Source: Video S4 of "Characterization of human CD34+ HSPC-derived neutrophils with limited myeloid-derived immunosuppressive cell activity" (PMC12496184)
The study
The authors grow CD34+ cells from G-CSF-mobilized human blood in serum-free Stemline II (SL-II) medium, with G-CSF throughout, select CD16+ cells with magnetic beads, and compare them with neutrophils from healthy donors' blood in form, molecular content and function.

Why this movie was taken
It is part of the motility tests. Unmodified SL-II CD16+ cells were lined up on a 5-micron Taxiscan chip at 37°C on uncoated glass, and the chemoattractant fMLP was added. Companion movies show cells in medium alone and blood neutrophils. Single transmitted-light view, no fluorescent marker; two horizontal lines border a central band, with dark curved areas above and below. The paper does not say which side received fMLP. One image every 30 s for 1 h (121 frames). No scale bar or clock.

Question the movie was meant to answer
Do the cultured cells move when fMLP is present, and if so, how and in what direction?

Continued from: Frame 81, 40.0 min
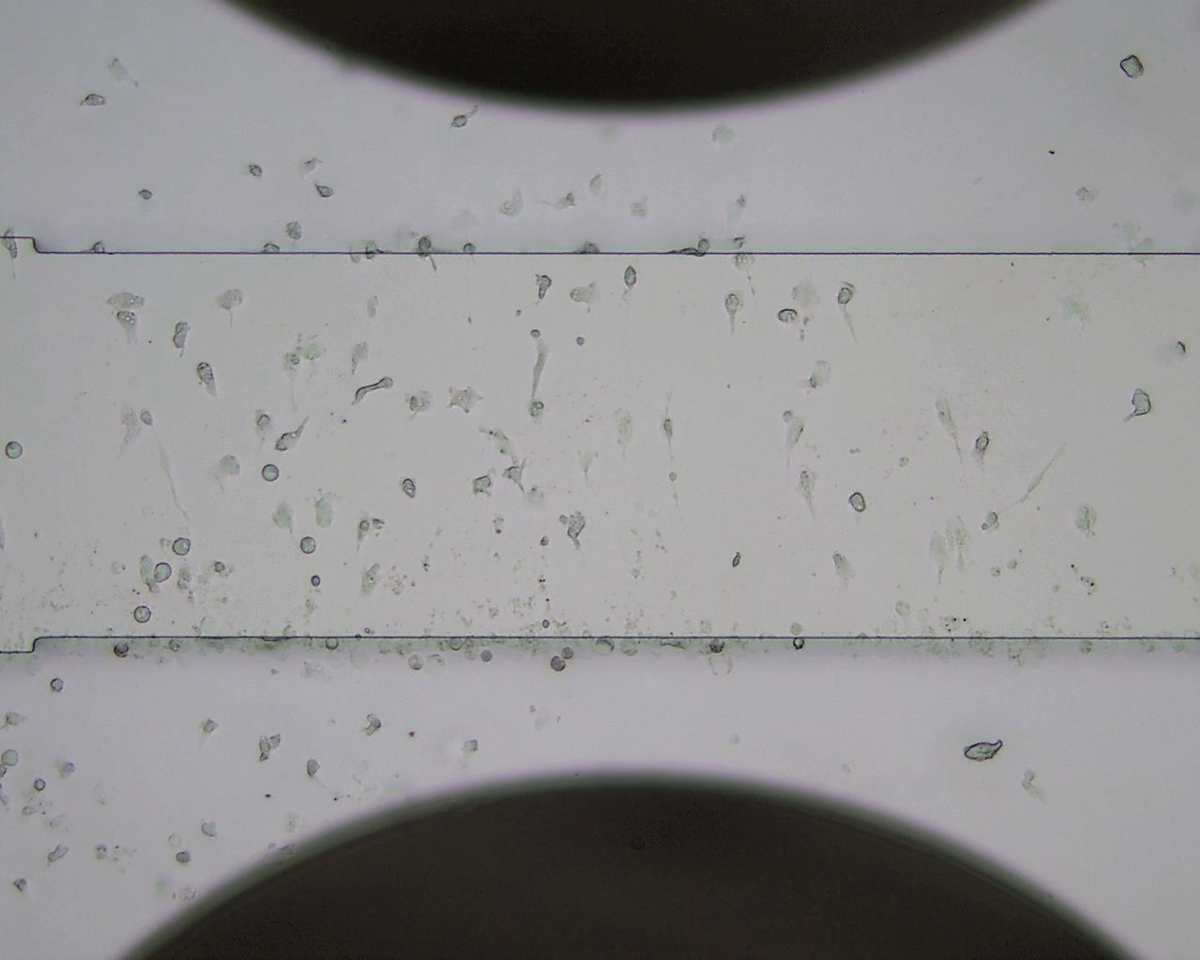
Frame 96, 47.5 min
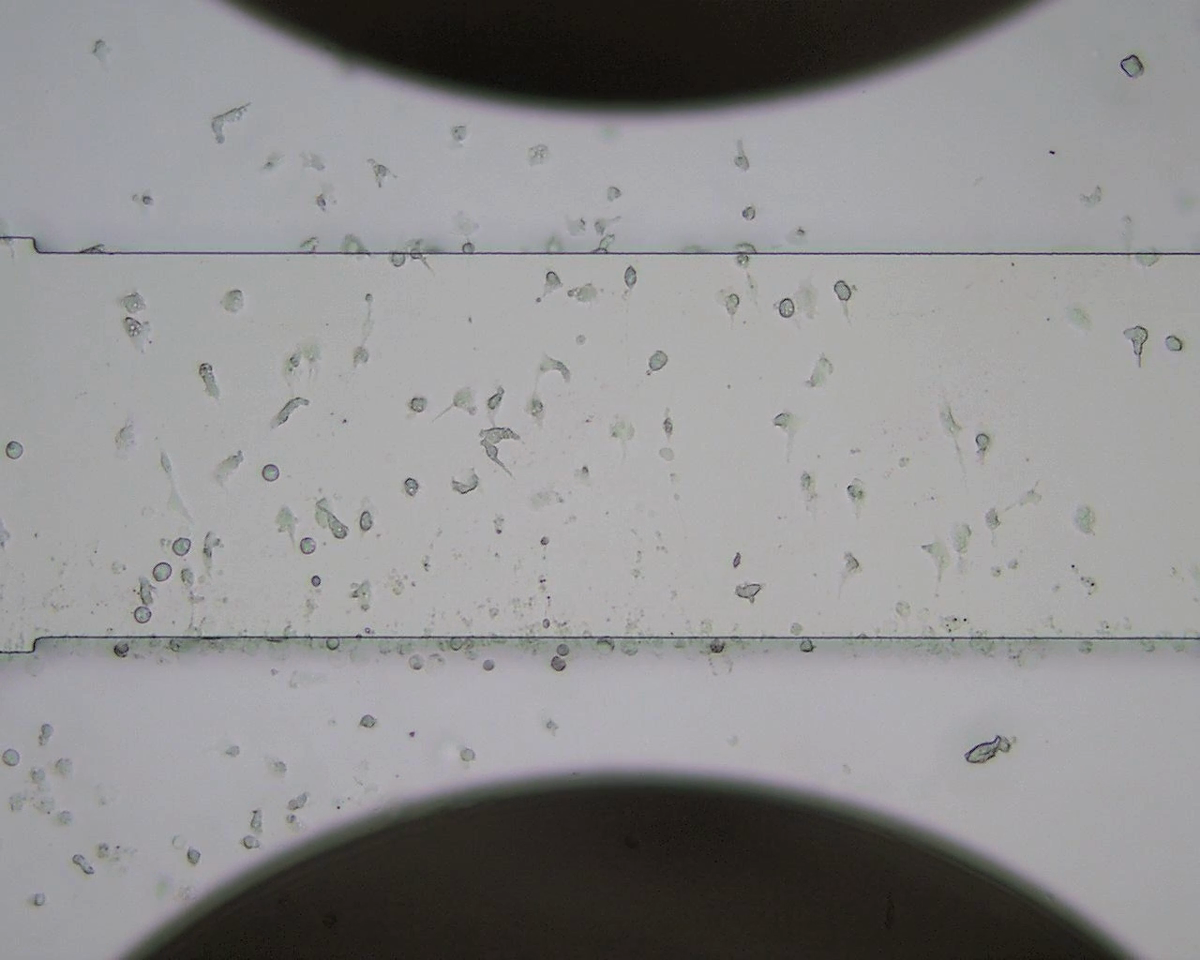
A few neutrophils still crawl very well, but they no longer share an inward course, so guidance has weakened while the speed of these cells has not. What appears to be the large sideways crawler keeps travelling along the gap, covering about 15 cell widths or more in 7.5 min, faster than the early inward leaders; brief contact near an anchored cell makes its identity less certain. Another turns back after 42.5 min and crawls about five to six widths toward the entry edge, passing a smooth round cell that stays put, which argues against flow. At the far border, one cell ends just inside the gap. Gradient decay or receptor desensitization could explain these headings; random motility could too.

Inward movement persists elsewhere: the ragged cell gains several widths before veering sideways, and new entrants appear near the entry edge. Meanwhile, two long-tailed cells shorten toward their anchors, probably as cortical tension outlasts frontal actin drive, while another extends a thin inward process from a fixed body.

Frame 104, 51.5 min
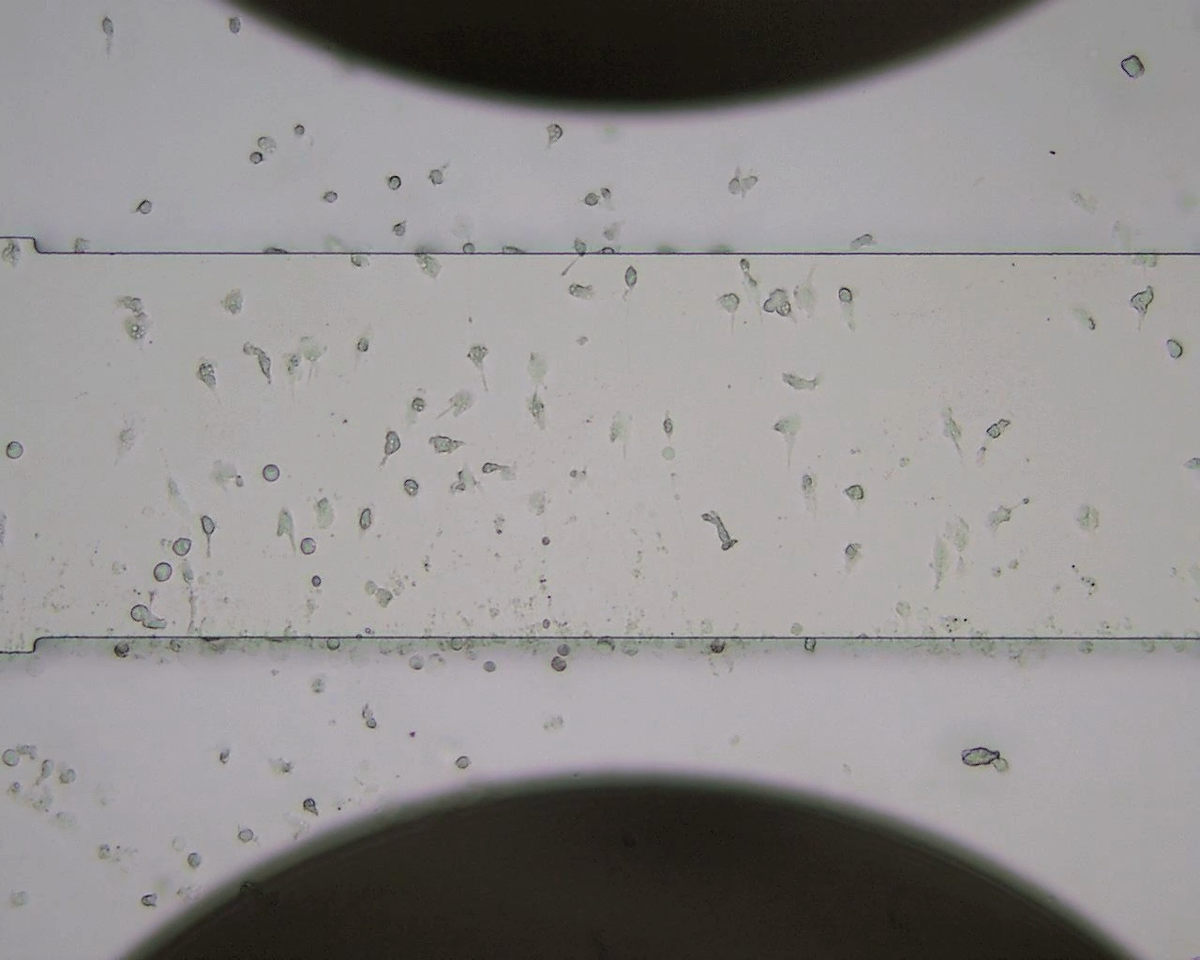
The neutrophils keep crawling one by one, with inward runs and sideways travel side by side, so no common heading has returned. One crawler, apparently the large one that had been travelling along the gap, covers five to six cell widths in about 3 min, mostly sideways and only slightly inward. By contrast, another frees itself from close contact with a neighbour near the entry edge and gains three to four widths, chiefly inward, in the last 2 min. Round cells beside both stay put, which again argues against flow. A different large crawler low in the gap stretches inward, but more slowly.

The sideways runner first slides past a tailed cell, then stops against a smooth round cell and ends pressed around or over it. This could be contact blocking its front or the start of engulfment, but no uptake is visible.

At the far border, a cell squeezes its body across while a thin tail remains inside, so the rear again releases last. Beyond it, one cell crawls straight outward for about five widths, while several ragged neighbours become compact and round, probably pausing. The inward run shows that some cells may still read a cue, though persistent random motility would give the same mixture.

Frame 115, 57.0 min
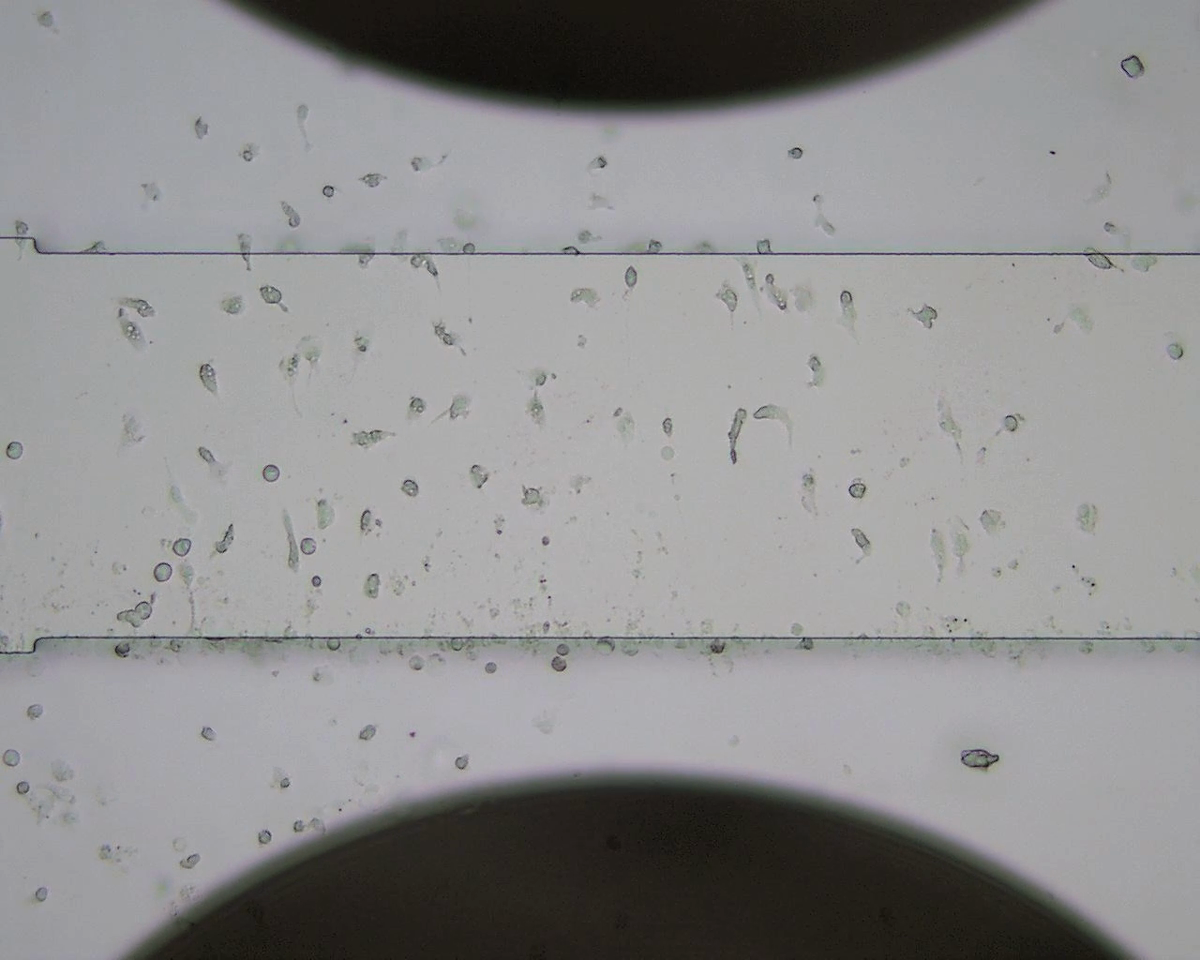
Individual neutrophils still sustain long inward runs near the end of the hour, while neighbours wander or barely move. One crawls obliquely inward from mid-gap for roughly 11 cell widths in 5.5 min, somewhat faster than the early leaders. Another covers about six and straddles the far border, and a third ragged cell also reaches it. Front protrusion and rear release are clearly still coordinated in these cells. Others travel sideways or slip slightly back toward the entry edge, so guidance differs between cells.

Near the far border, the crawler that had pressed against a smooth round cell separates from it, slides over a second smooth cell and continues sideways. The contact was therefore temporary, which weakens my suggestion of engulfment.

The large crawler low in the gap turns inward but gains only about six widths. A pale sheet stretches sideways into a bent strand, then rounds up near its start, probably a front that failed to gain traction. With no clear new entrants, late motility reflects cells already inside. Some cells may still follow a cue, but with so many sideways courses these late runs alone do not show chemotaxis.

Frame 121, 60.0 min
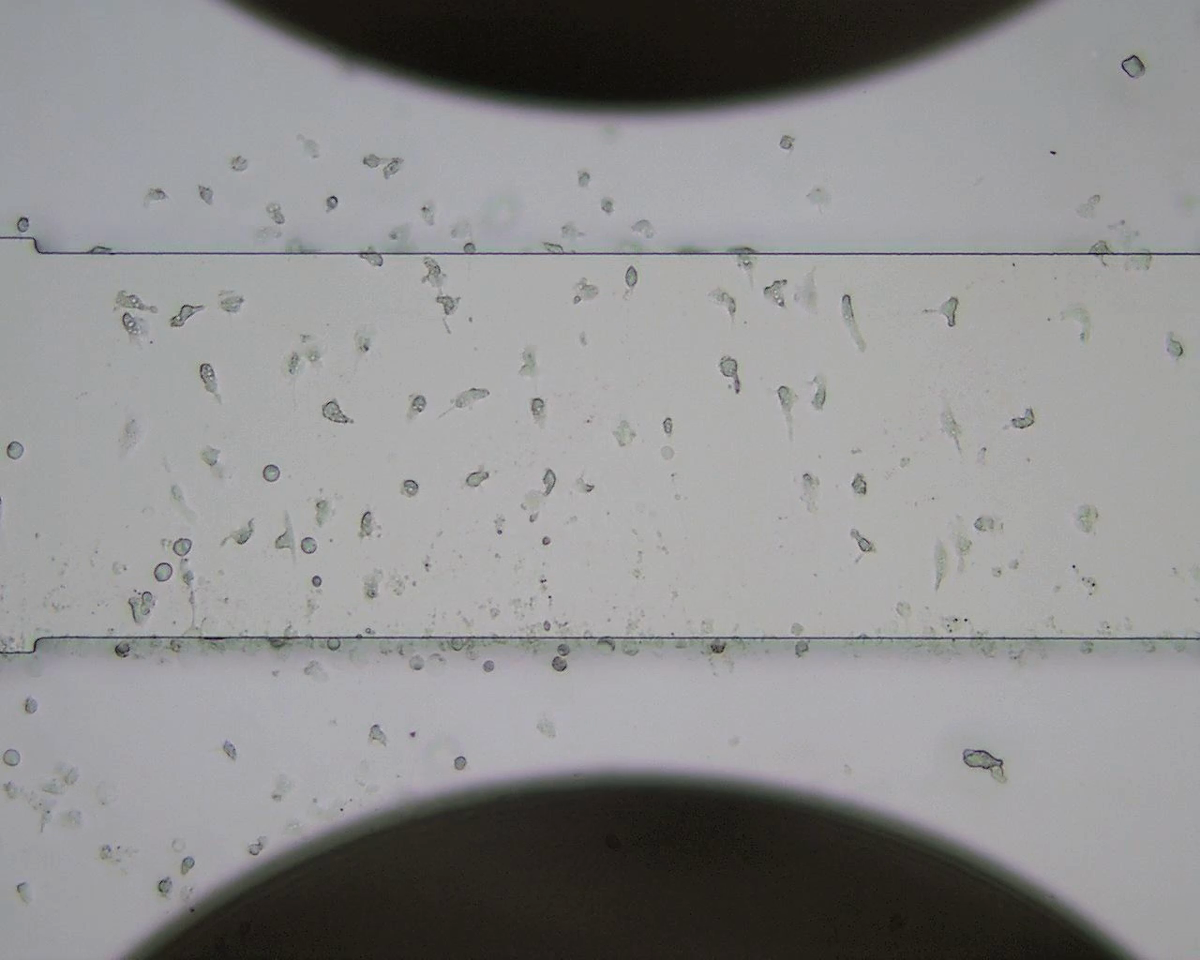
The cultured neutrophils end the hour still motile, with inward runs alongside turning and stalling. One large tailed cell advances three to four cell widths inward in 3 minutes, and a neighbouring horseshoe appears to resolve into a teardrop, again one front replacing two. At the far border, a straddling cell clears the gap by about 58 min. Nearby, the crawler that had run obliquely inward swings sideways, slides over a pale cell and leaves it on the other side, further weakening engulfment as a reading of such contacts.

Other fronts fail: one cell stretches inward, then pales with little net gain, and a long anchored cell collapses onto its base, probably as cortical tension outlasts actin drive. Two rounded cells now become ragged or bent, so rounding can be a reversible pause and not always inactivity, as I first allowed; several others never crawled.

Overall, these cells polarize, crawl and cross toward one side, with a strong inward bias in the first 24 min and mixed headings afterwards. In the companion movie that appears to show cultured cells in medium alone, a few cells wander into the gap and almost none crosses in an hour. That contrast makes fMLP-driven chemotaxis the best reading of the early wave, though fewer cells were in the gap there and the two movies are single runs.

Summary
Human neutrophils crawl by coupling actin growth at the front to myosin contraction and adhesion release at the rear. In other work, fMLP drives this through FPR1, Gi and Rac, and a gradient biases where the front forms; no molecules are labelled here.

At 0 min the cultured cells crowd one edge of the gap, and by 3 min many are squeezing in. By 8.5 min they are crawling inward with ragged fronts, many trailing tails. By 10.5 min two horseshoe-shaped cells resolve to single fronts. Free leaders then move roughly 14 to 21 µm/min, if the gap has the 260 µm length given for this type of chip [PMC5374612], while tethered cells lag. Leaders reach the far border by 18 min and cross from about 19 min; over a dozen lie along or beyond it by 32.5 min. Until 24 min more than four in five moves are inward. After that few cells move, and inward runs mix with sideways travel, turn-backs, stalling and collapsing tails. Several smooth round cells never crawl.

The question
The cells clearly move with fMLP present: many polarize and crawl individually (3 to 18 min), and some do so until 60 min. Round cells that stay put beside moving ones argue against flow.

Net movement runs from the loading edge across the gap. Of the moves tracked inside it, about 90% pointed inward up to 18 min and about 80% from 18 to 24 min, with almost none back; from 24 min on, headings were mixed. In the companion movie that appears to show cultured cells in medium, a few cells wander in and almost none crosses in an hour, so spreading into empty space does not by itself reproduce the early wave. Chemotaxis toward fMLP is therefore the best reading. It is not final: fewer cells were in the gap in that movie, its identity rests on file order and cell appearance, and the fMLP side is unstated, although in this device it is usually opposite the cells [PMC5374612]. In the companion that appears to show blood neutrophils with fMLP, nearly all cells cross by 18 min at about 17 to 19 µm/min, so the cultured population is slower and more uneven, although its leaders match that speed.

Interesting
1. Rear release seems to limit speed. Tethered heads gain little from fixed anchors (13 to 25 min), and some cells draw out beaded threads (14.5 to 18 min), whereas the blood cells show few long tails. In other work, Helicobacter pylori-infected neutrophils in the same type of assay elongated and slowed through a uropod retraction defect with misregulated myosin IIA [PMC9630475]. Tethering is clear; weak RhoA-myosin contraction or persistent integrin adhesion is a guess. Test with integrin blockade, myosin-activity imaging and a membrane dye, on matched glass.

2. The shared inward heading ends early, at about 24 min, as the fraction of moving cells also falls; yet the few late movers are as fast as the early leaders or faster, whether they run sideways (47.5 min) or inward (40 and 57 min). Speed therefore outlasts common guidance. Departure of the best responders, gradient decay, receptor desensitization or sliding tethers could explain it. The change is well supported; its cause is not. Test with a fluorescent gradient tracer, fresh fMLP and whole-hour tracking.

3. CD16+ cells differ sharply in response. Some smooth round cells never crawl during the hour, while others start late or resume after rounding (40 and 60 min). Difference is certain; immaturity, death or low FPR1 are guesses. Test with viability dye, FPR1 staining and calcium imaging on tracked cells.

